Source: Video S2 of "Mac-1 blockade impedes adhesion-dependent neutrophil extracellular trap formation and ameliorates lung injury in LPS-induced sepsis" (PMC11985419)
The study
The authors isolate neutrophils from human blood and test whether contact with endothelial cells, or with the endothelial adhesion protein ICAM-1, affects the release of neutrophil extracellular traps (NETs, extracellular DNA carrying neutrophil proteins) under different stimuli.

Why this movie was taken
It belongs to a set comparing unstimulated neutrophils with neutrophils given different stimuli on ICAM-1-coated glass, without endothelial cells. Here the stimulus is PMA, a protein kinase C agonist used as the positive control. No blocking antibody is listed. Single panel: bright-field background overlaid with Hoechst 33342 (blue, nuclei) and Sytox green (green, a membrane-impermeable DNA dye used to label extracellular DNA). Live imaging every 5 min for 4 h; no clock is seen in the supplied frames. Scale bar 50 µm.

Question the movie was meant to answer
How do neutrophils adhering to ICAM-1, and their DNA staining, behave over 4 h with PMA?

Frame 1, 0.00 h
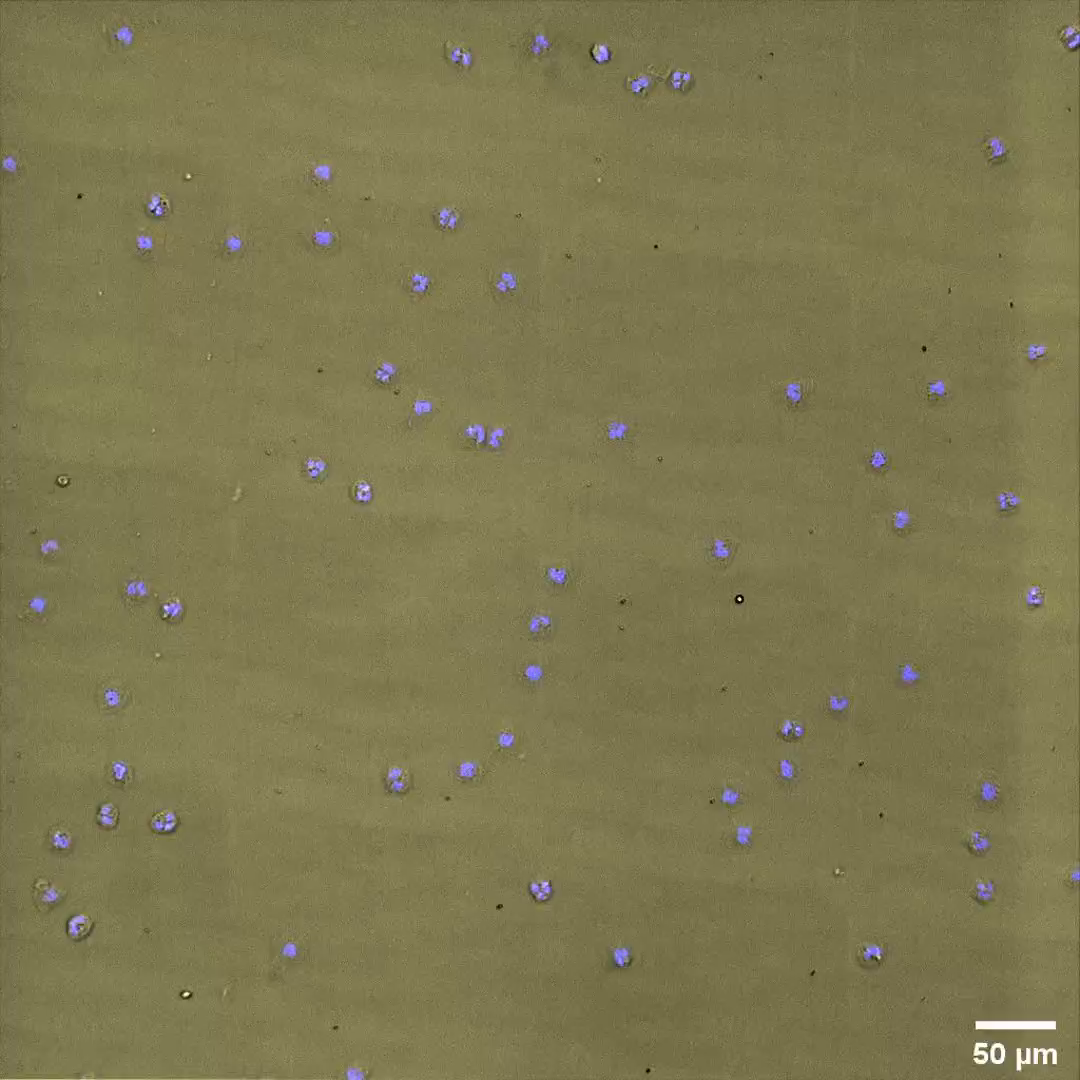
Neutrophils are short-lived blood cells with segmented nuclei and cytoplasm packed with granules of proteases and antimicrobial proteins. In inflamed vessels, ICAM-1 on the endothelium binds their β2 integrins (LFA-1 and Mac-1), which anchor the cells and also signal into them. Here ICAM-1-coated glass isolates that contact from everything else an endothelial cell provides. PMA bypasses surface receptors and activates protein kinase C directly; in other work this drives NADPH oxidase, and over hours elastase entry into the nucleus, histone cleavage, chromatin decondensation, and finally rupture of the nuclear envelope and plasma membrane. Hoechst enters living cells and reports nuclear shape, whereas Sytox needs a broken membrane or released DNA, so together they can separate nuclear swelling from loss of membrane integrity.

At the start the neutrophils are intact and have not begun NET release. Hoechst shows compact nuclei, many clearly split into two to four lobes, meaning the chromatin is still condensed, and no cell or surrounding area stands out with Sytox. The cells sit mostly singly; some have a rounded, refractile outline and others a faint, flatter margin, probably reflecting different degrees of spreading. One frame cannot show how firmly they adhere or whether they crawl.

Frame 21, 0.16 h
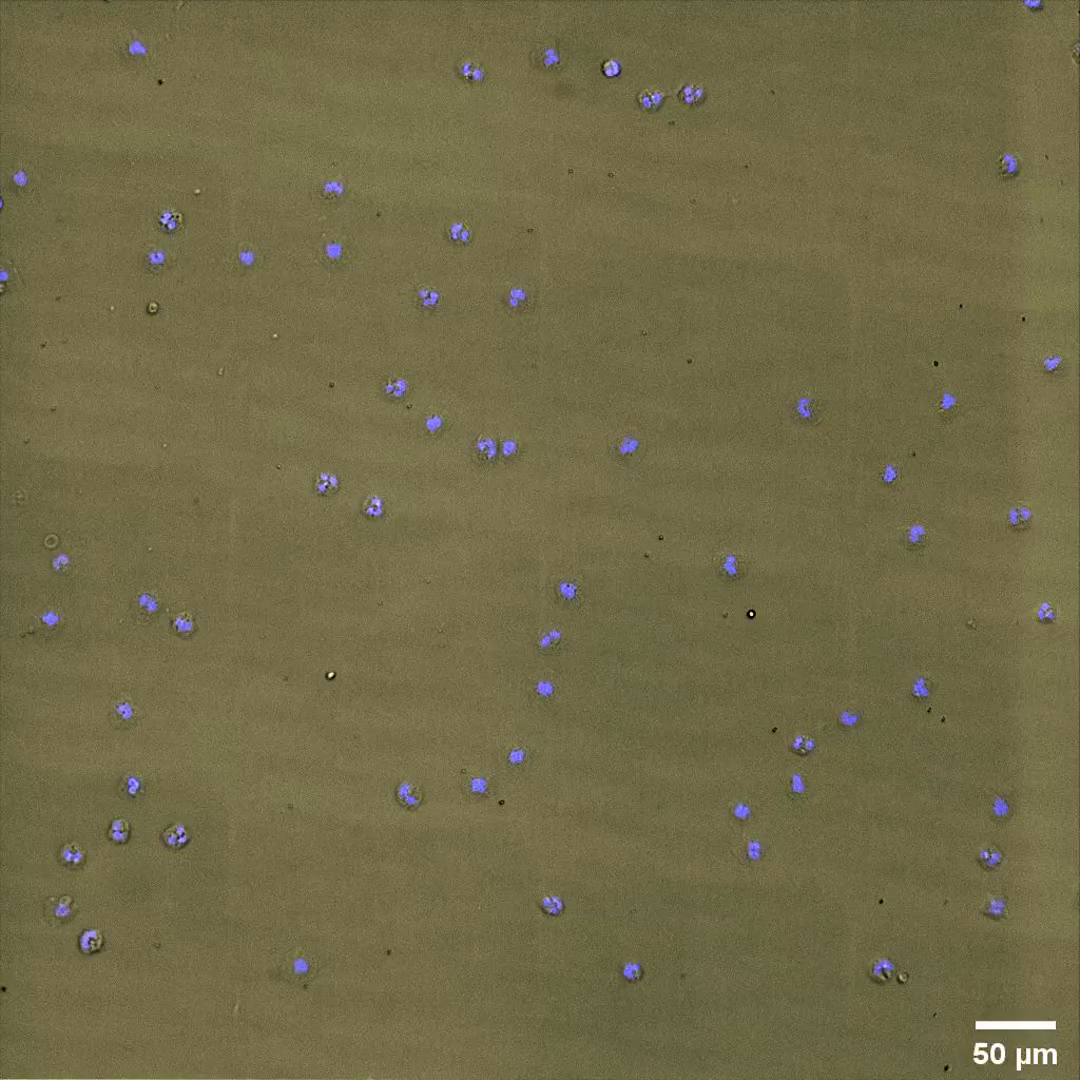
The neutrophils are still in the lag before NET release, and they hold their positions instead of crawling. Over about ten minutes neighbouring cells keep nearly the same spacing, and the common displacement is stage drift because an immobile particle shares it. This answers the question the first frame left open: the cells seem anchored. ICAM-1 alone is probably not the reason, because in the companion movie without stimulus neutrophils on ICAM-1 stretch out, form tails and typically shift 2 to 3 µm between exposures. PMA therefore probably stops the crawling, perhaps by strengthening β2-integrin adhesion and upsetting front-rear polarity; neither is measured here.

Hoechst still outlines compact, lobed nuclei. The lobes shift and turn slightly in several cells, suggesting a working cytoskeleton, though focus may contribute. No cell shows evident Sytox staining, so membranes remain closed. PMA usually triggers the oxidative burst within minutes, so signalling may already be under way, but neither dye reports it; chromatin decondensation has not visibly begun.

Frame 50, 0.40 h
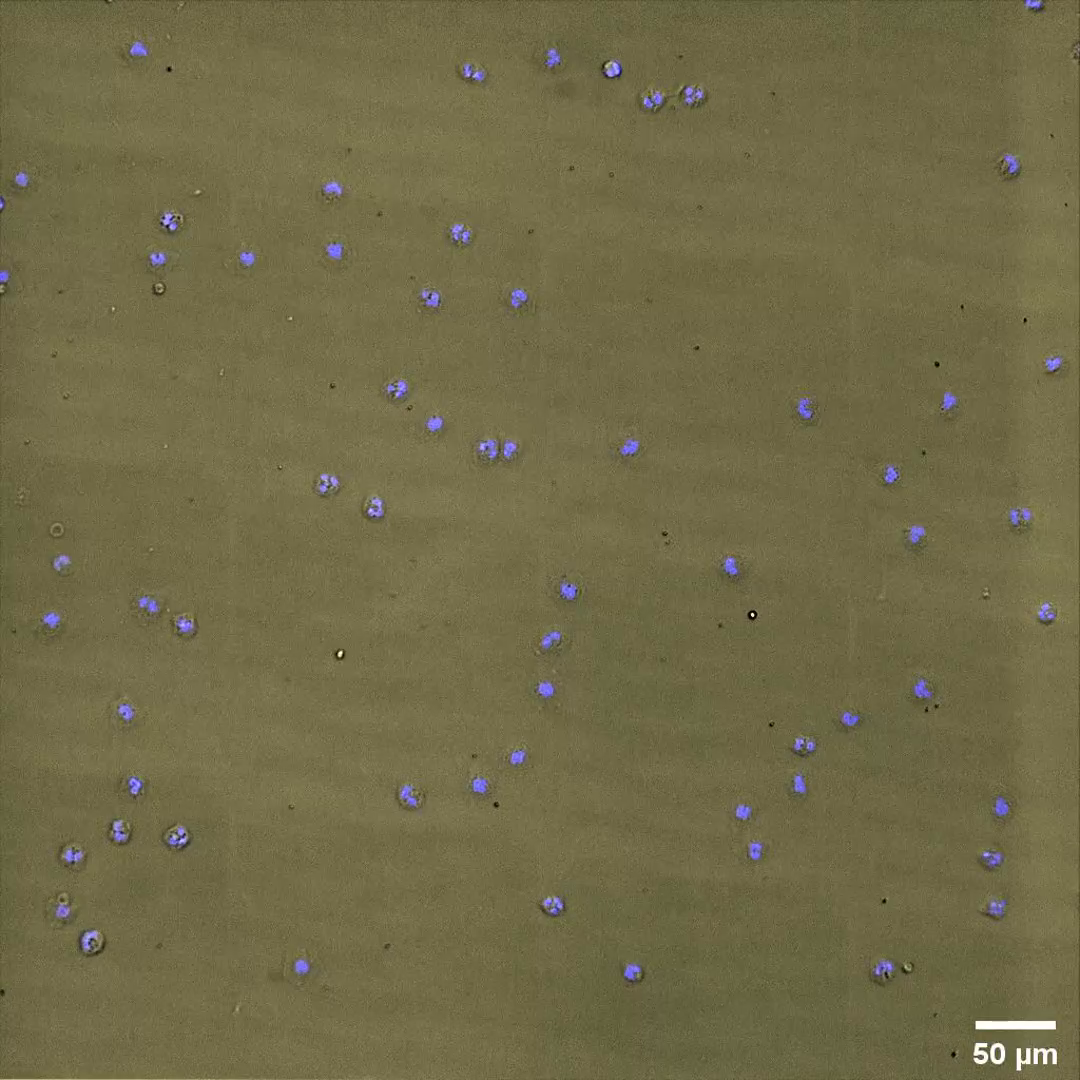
The neutrophils remain in the lag before NET release, firmly attached and with their nuclei still lobed. Several loose particles now drift by roughly a cell diameter or more, while the cells beside them stay within a micrometre or two. This strengthens the earlier reading that the cells are anchored: the fluid moves unattached material but does not carry them along, and none of them crawls.

Hoechst shows lobes shifting within a few cells, and in some they sit closer together than before. These are small rearrangements without consistent swelling, so they probably reflect lobes turning inside a living cell rather than the start of chromatin decondensation. No cell gains evident Sytox staining, so there is no sign of membrane rupture or extracellular DNA at about 24 minutes.

This quiet phase fits PMA-driven NETosis in other work, where oxidant production and granule protease release precede visible nuclear change. Those steps are invisible to both dyes, so their progress here is a guess.

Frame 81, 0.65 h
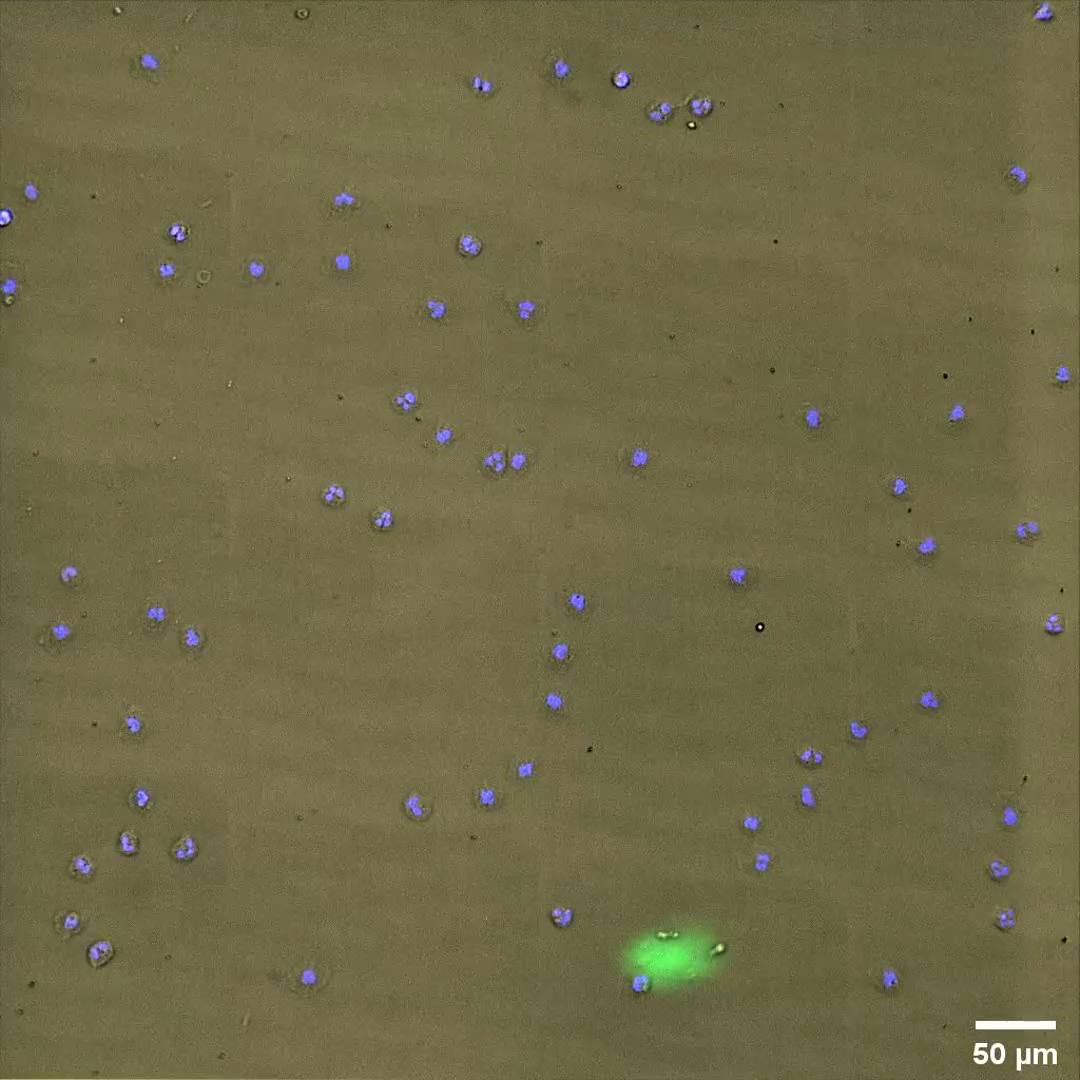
The resident neutrophils are still in the lag before NET release, even though extracellular DNA has now appeared among them. A Sytox-positive cloud about 60 µm across enters from outside the field at about 0.52 h, and within minutes lies against an attached neutrophil, where it stays almost still. No cell in view produced it: the neighbouring neutrophil keeps its compact, Hoechst-stained nucleus and shows no Sytox nuclear stain of its own. The cloud is probably loose, decondensed DNA carrying trapped refractile debris, from a cell that broke elsewhere. At about half an hour this is early for PMA-driven NETosis, so damage during isolation is a plausible source, though an early NET cannot be excluded. Its halt suggests that it snagged on the cell or the glass.

The other neutrophils keep their spacing and their lobed nuclei. Some lobes rearrange again, without consistent swelling, so resident chromatin remains condensed and membranes closed.

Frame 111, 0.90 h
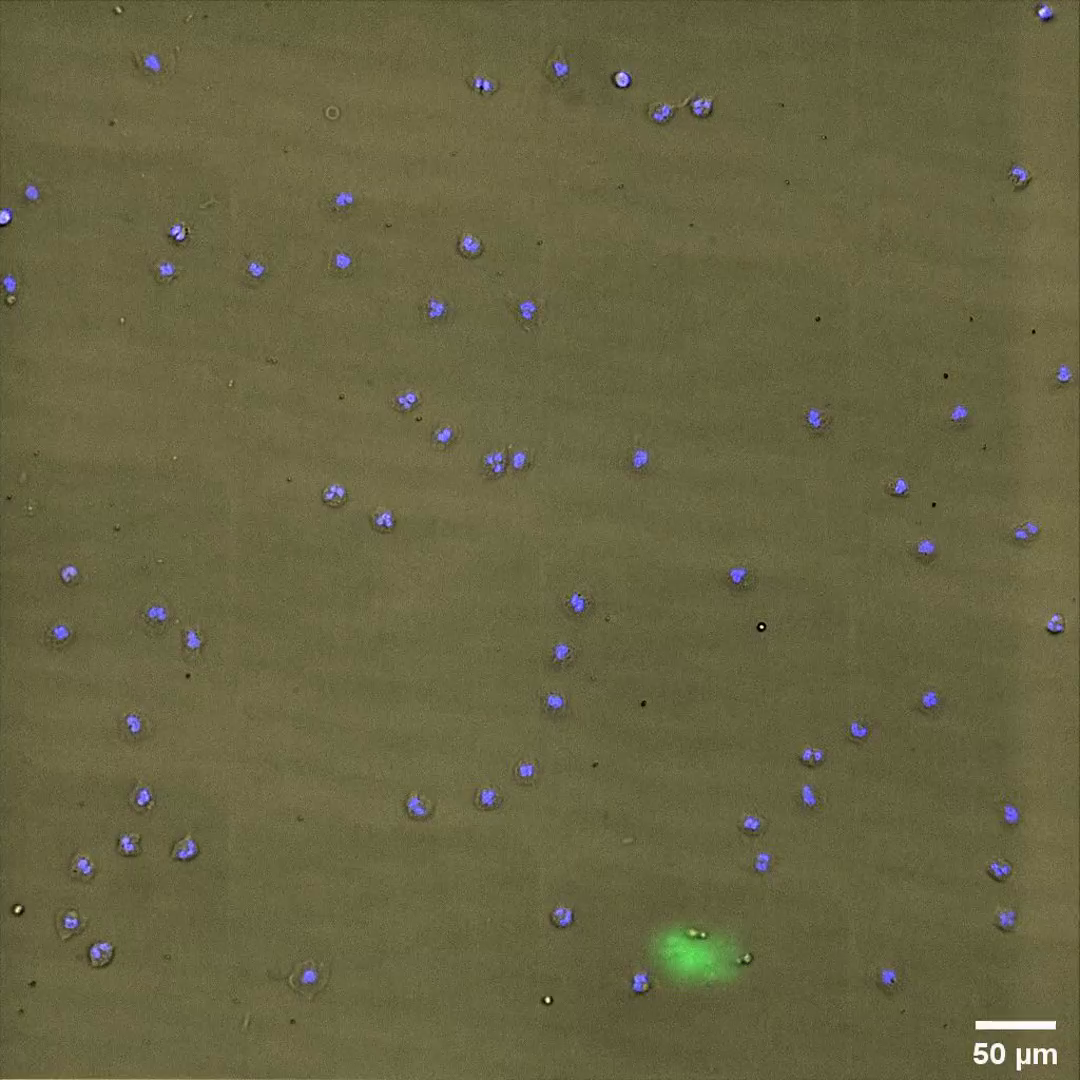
The resident neutrophils are still in the lag before NET release at about 54 minutes. They keep their positions, and Hoechst still shows compact, lobed nuclei with only small rearrangements; none shows evident Sytox staining. PMA has therefore not yet visibly swollen the chromatin or opened the membranes. A few cells show slightly clearer or more irregular margins, which may mean continued spreading, though focus could contribute.

The extracellular DNA cloud is only loosely held. It stays almost still at first, then slips away from the neighbouring neutrophil, moving about 15 µm in all, mostly in the last step, and its debris travels with it. That cell stays anchored, with a lobed, Sytox-negative nucleus, so any attachment to it was weak; the earlier snagging idea holds only as a temporary tether. The moving cloud is weaker and slightly smaller, probably through bleaching, focus, or folding and partial loss of DNA, and does not report new release.

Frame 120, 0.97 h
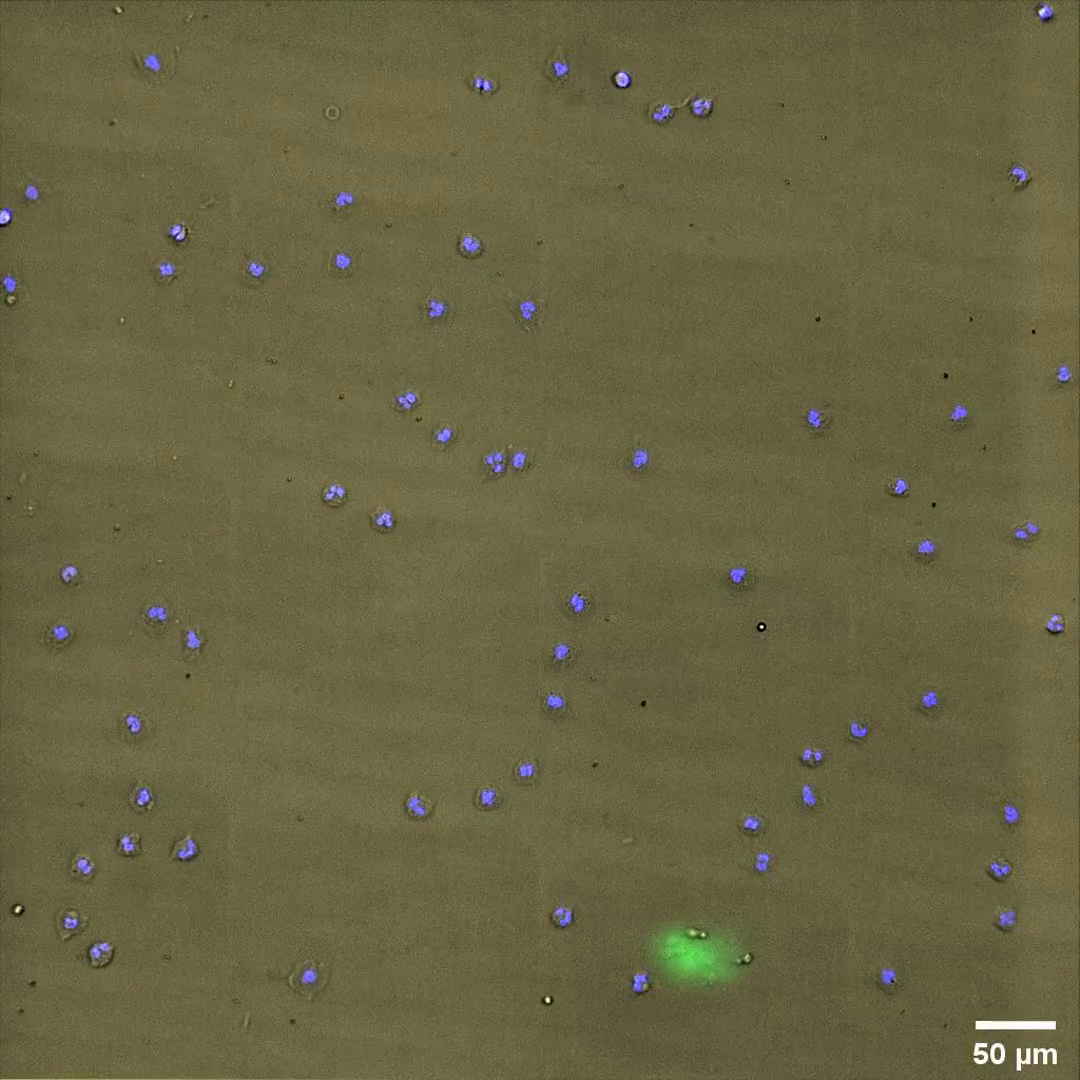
The movie offers no new view of the neutrophils here. Each exposure is held on screen until the next one about five minutes later, and this frame still shows the same exposure as before. The unchanged cells therefore say nothing about how fast the hidden steps, such as oxidant production and protease release, are proceeding, and the resting extracellular DNA cloud cannot be said to have stopped drifting.

That single exposure, a little under an hour into the recording, still gives a clear state. The neutrophils are anchored, their Hoechst-stained nuclei are compact and mostly lobed, and none takes up Sytox, so PMA has not yet produced chromatin swelling or membrane rupture that these dyes can detect. The free DNA lies with its debris a short distance from an attached neutrophil. That neighbour keeps a condensed, Sytox-negative nucleus, so more than 20 minutes near free DNA has not visibly pushed it toward NET release.

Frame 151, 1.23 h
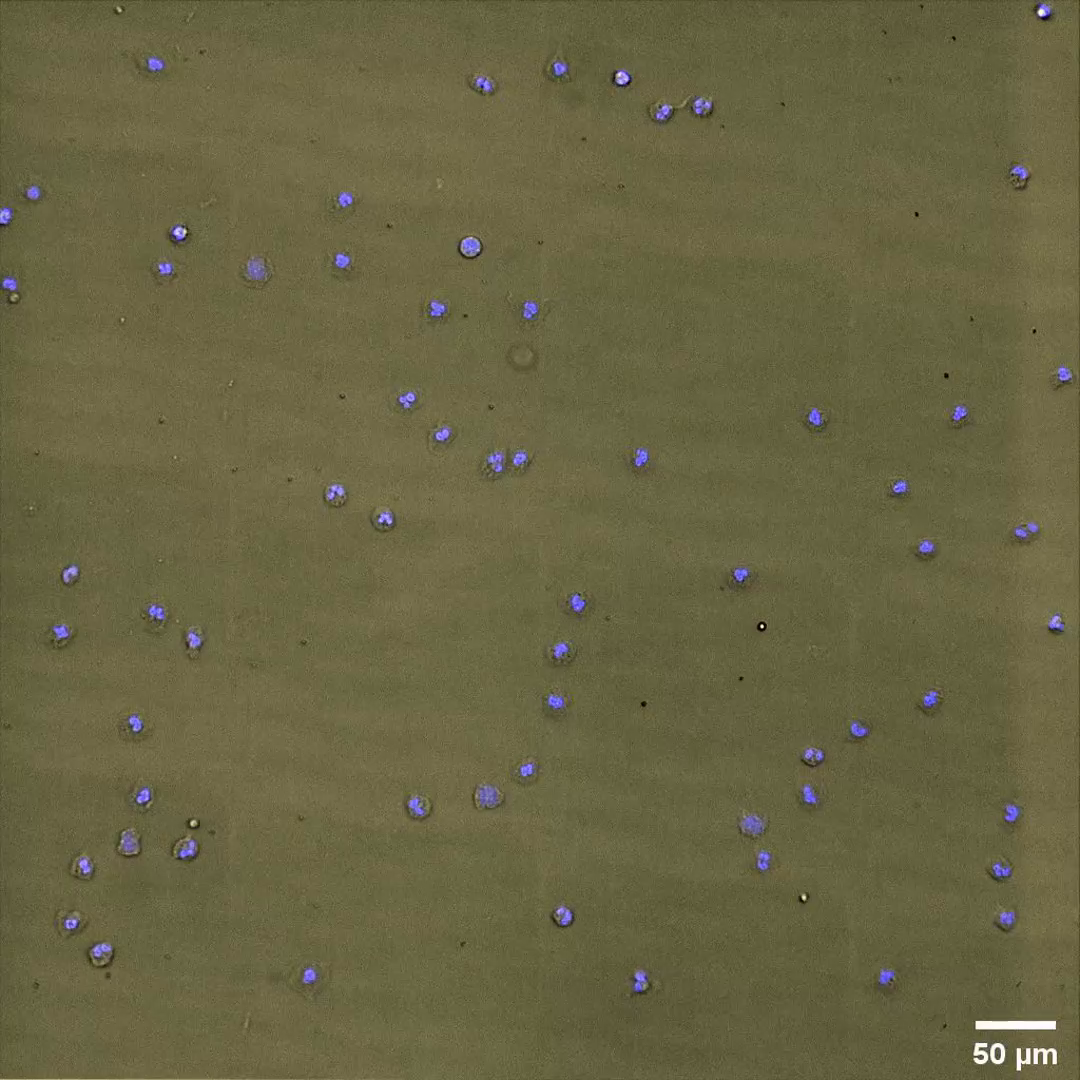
The first neutrophils have left the lag: about five of the roughly fifty in view, scattered among unchanged neighbours, have begun decondensing their chromatin. Their separate lobes have merged into broad, fainter Hoechst areas that fill much of the cell, as expected when the same DNA spreads through a larger volume. A given nucleus makes this change within about 5 to 10 minutes, and different cells start at different times between about 1.1 and 1.23 h. This suggests that slow hidden steps end in a threshold-like switch. In other work, elastase and histone cleavage drive this swelling; here that is a guess. One swollen cell has also rounded, probably as its cytoskeleton gives way.

No cell shows Sytox staining, so plasma membranes appear still closed and no NET has been released; the dyes cannot show whether nuclear envelopes have opened. The free DNA cloud and its debris are gone, probably carried off, although fluorescence was briefly missing as they left.

